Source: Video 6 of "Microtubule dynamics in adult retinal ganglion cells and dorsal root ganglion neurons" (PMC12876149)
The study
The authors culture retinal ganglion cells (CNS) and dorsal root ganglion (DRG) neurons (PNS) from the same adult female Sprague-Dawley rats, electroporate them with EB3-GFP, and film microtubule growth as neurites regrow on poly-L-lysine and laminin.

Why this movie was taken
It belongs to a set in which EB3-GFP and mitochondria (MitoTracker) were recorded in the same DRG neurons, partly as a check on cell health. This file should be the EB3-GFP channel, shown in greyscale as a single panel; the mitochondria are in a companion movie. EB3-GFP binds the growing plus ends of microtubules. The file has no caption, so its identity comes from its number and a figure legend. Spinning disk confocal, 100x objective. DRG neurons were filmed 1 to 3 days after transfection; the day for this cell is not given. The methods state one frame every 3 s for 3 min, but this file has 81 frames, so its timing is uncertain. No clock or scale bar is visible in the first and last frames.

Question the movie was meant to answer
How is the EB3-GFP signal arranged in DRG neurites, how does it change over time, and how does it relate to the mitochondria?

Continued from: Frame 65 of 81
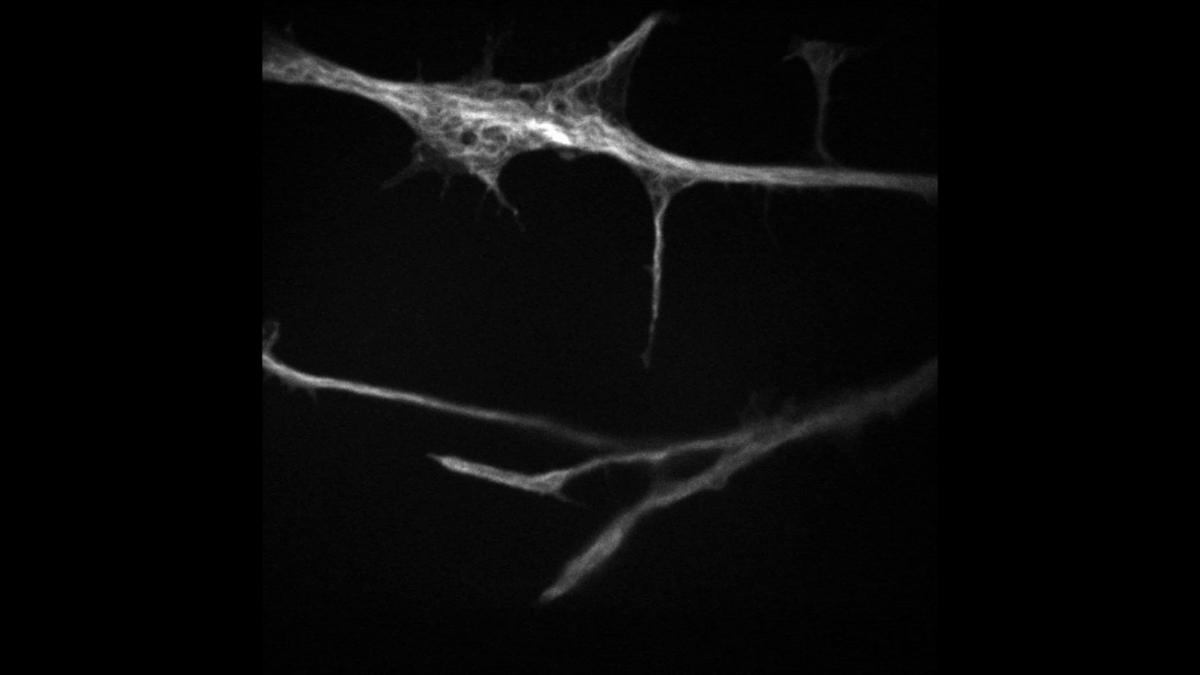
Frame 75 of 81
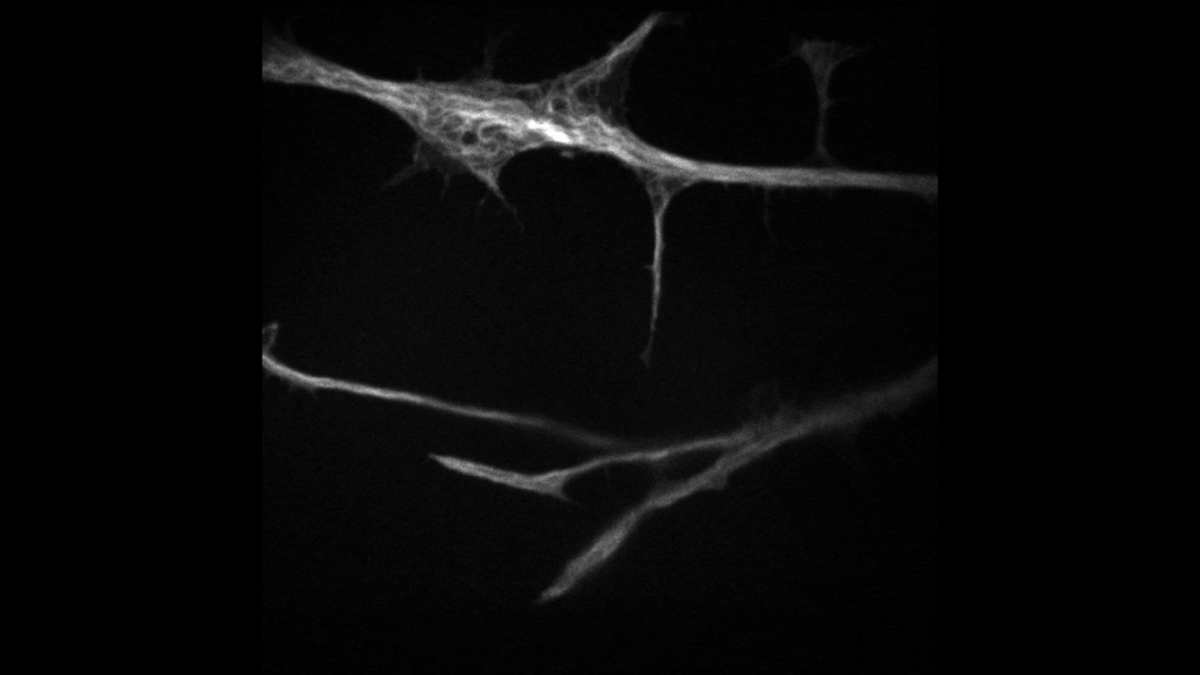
The neuron's best branch candidate loses ground. At the expansion's lower edge, the bright spot at the protrusion's kink fades early on without travelling, and the signal there falls back toward its level before microtubules seemed to grow in. The strand straightens and then dims, while its faint tip holds position and the signal stays strong only at the base. Probably the microtubules that had reached the kink shrank back, as dynamic ends often do when nothing stabilises them. A straighter strand on an anchored tip would fit tension in its actin core; focus or bleaching could add to the dimming.

Inside the expansion, the arch beside the dark gap curves into a hook over the second gap. The shape is a further step in a slow drift and does not return to the earlier curl. The through-bundle again holds, which supports local bending or sliding.

A small bright remnant of the ridge persists just below that bundle, probably a folded ruffle. The small growth cone keeps spiking sideways without moving forward, and a nub appears on its neck. The long side branch keeps its length while spots still move outward inside it.

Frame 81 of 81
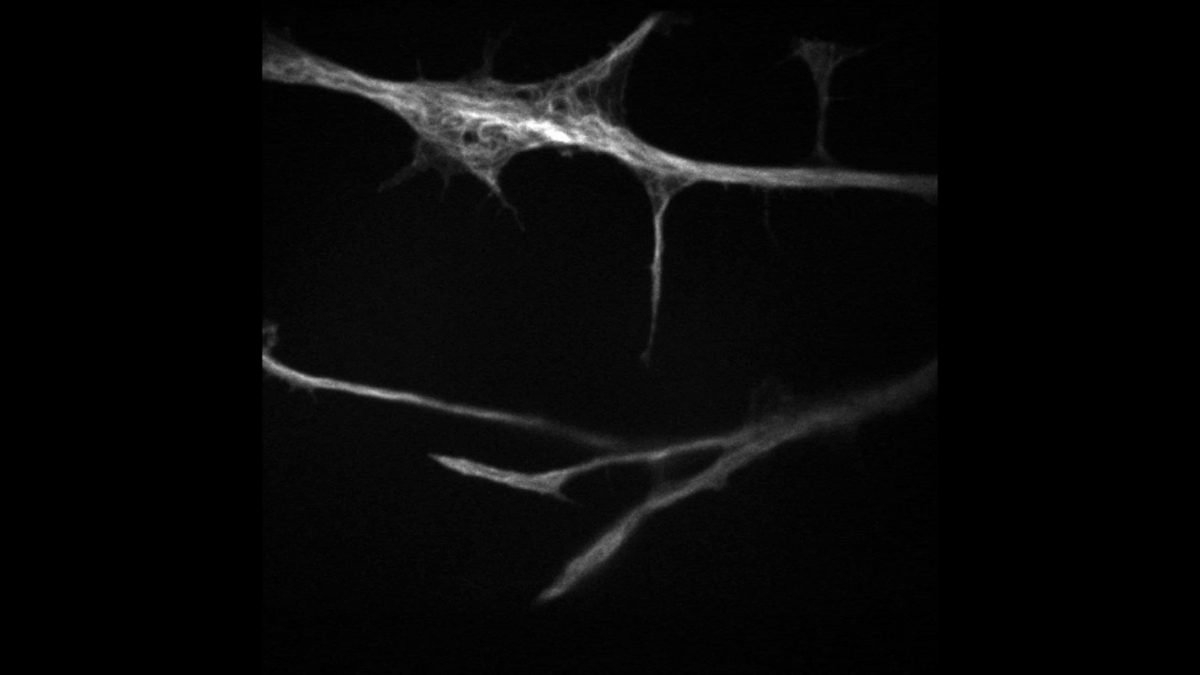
The neuron ends the recording with its backbone intact and its branch candidate back where it began. At the expansion's lower edge, the strand that had straightened bends again into a kinked path while its far tip stays put, so the straightening was a passing state and sustained tension is less likely. Strong EB3-GFP signal stops near the base.

Beside the persistent dark gap, the hooked arcs keep nearly the same form over these last frames while the through-bundle holds course. The middle neurite's loop crumples further, a fine spike stands out on the small growth cone's neck, and a faint, thin-rimmed lobe becomes clearer where the lower neurites meet, as expected of short-lived actin probes.

Over the movie, microtubule ends grew toward the tip of the long side branch and briefly into one protrusion, and curved microtubules and membrane kept remodelling, all without measurable branch outgrowth. Lattice labelling probably hides most growing ends in the thick bundles, and without a scale their speed cannot be given in micrometres.

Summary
Regrowing DRG neurites combine a microtubule backbone with actin-rich edges that probe for new paths; actin is unlabelled, so its role here is inferred. EB3-GFP marks continuous filaments, probably because high expression coats the lattice, but growing ends still show in thin processes. At 3 s per frame the movie lasts about 4 min. A related movie has 61 frames, exactly the stated 3 min at 3 s, so this one was probably filmed longer. A field and focus shift falls at frame 14 (nominally 39 s).

Bundles kept their courses throughout. In the long side branch, brighter spots moved toward the tip again and again (frames 6-13, 26-34, 37-45, 48-68), each covering about 0.5-1% of the branch's length per frame, while the tip held. Strong signal advanced into one protrusion from about frame 30 (87 s), reached a kink by about 50-55 (147-162 s), stalled, and was lost after about 66 (195 s). In the expansion, curved microtubules beside a persistent dark gap changed shape slowly and continuously. Veils spread up to about frame 45 and folded back from 55.

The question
Mostly answered. EB3-GFP is arranged as parallel bundles in shafts, looping and crossing filaments in the expansion, strong signal along the long side branch, and weak, diffuse signal in veils and the small growth cone (frames 1, 35, 81). Over time the bundles persist, growing ends run outward in the side branch and briefly in one protrusion, and curved filaments change shape. Growth direction there is toward the tip; speed cannot be given in micrometres without a scale. The compact bundle's bright patch appears with the focus shift, and mitochondrial signal at the same place brightens too, so depth is the likely cause.

The companion movie (Video 7) shows the same cell. Mitochondria lie as rods along the bundles and in the side branch, as a cluster with curled forms in the expansion, and at the small growth cone. Most barely move, while EB3-GFP spots pass along the side branch; its outermost mitochondrion drifts slowly toward the base and leaves view near frame 62. The dark gap contains no mitochondrion at any sampled frame.

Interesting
Plus ends keep growing into the long side branch, yet it stalls. In cultured mouse DRG growth cones, microtubule growth measures also did not differ between extension and retraction [PMC6056669]. Slow growth, or suppression by excess EB3, remains possible; EB3 overexpression reduced dendritic branching in hippocampal neurons [PMC8875759]. Hour-long imaging at low and high EB3-GFP with an actin marker would test this.

One protrusion shows a probable microtubule entry, stall and loss within about two minutes. I am fairly sure of the advance, because its base signal was steady, and less sure that single microtubules shrank, since dimming could include bleaching. Sparse tubulin labelling, with and without a stabilising drug, would test it.

Curved microtubules drift in shape beside an unmoving bundle (frames 15-81) without returning to an earlier form. Motors, growth against an obstacle, or organelles could bend them: a hooked mitochondrion beside them leaves view at frames 21-25. Focus may contribute. Photobleached marks on labelled tubulin, z-stacks and motor inhibition would separate these.

Under the shaft opposite the small growth cone, a faint veil present at frame 1 is largely gone by 35, and a thin filopodium is distinct from about 65. A trace of it is visible earlier, so it may have been uncovered or thickened, not newly made. An actin reporter would tell.

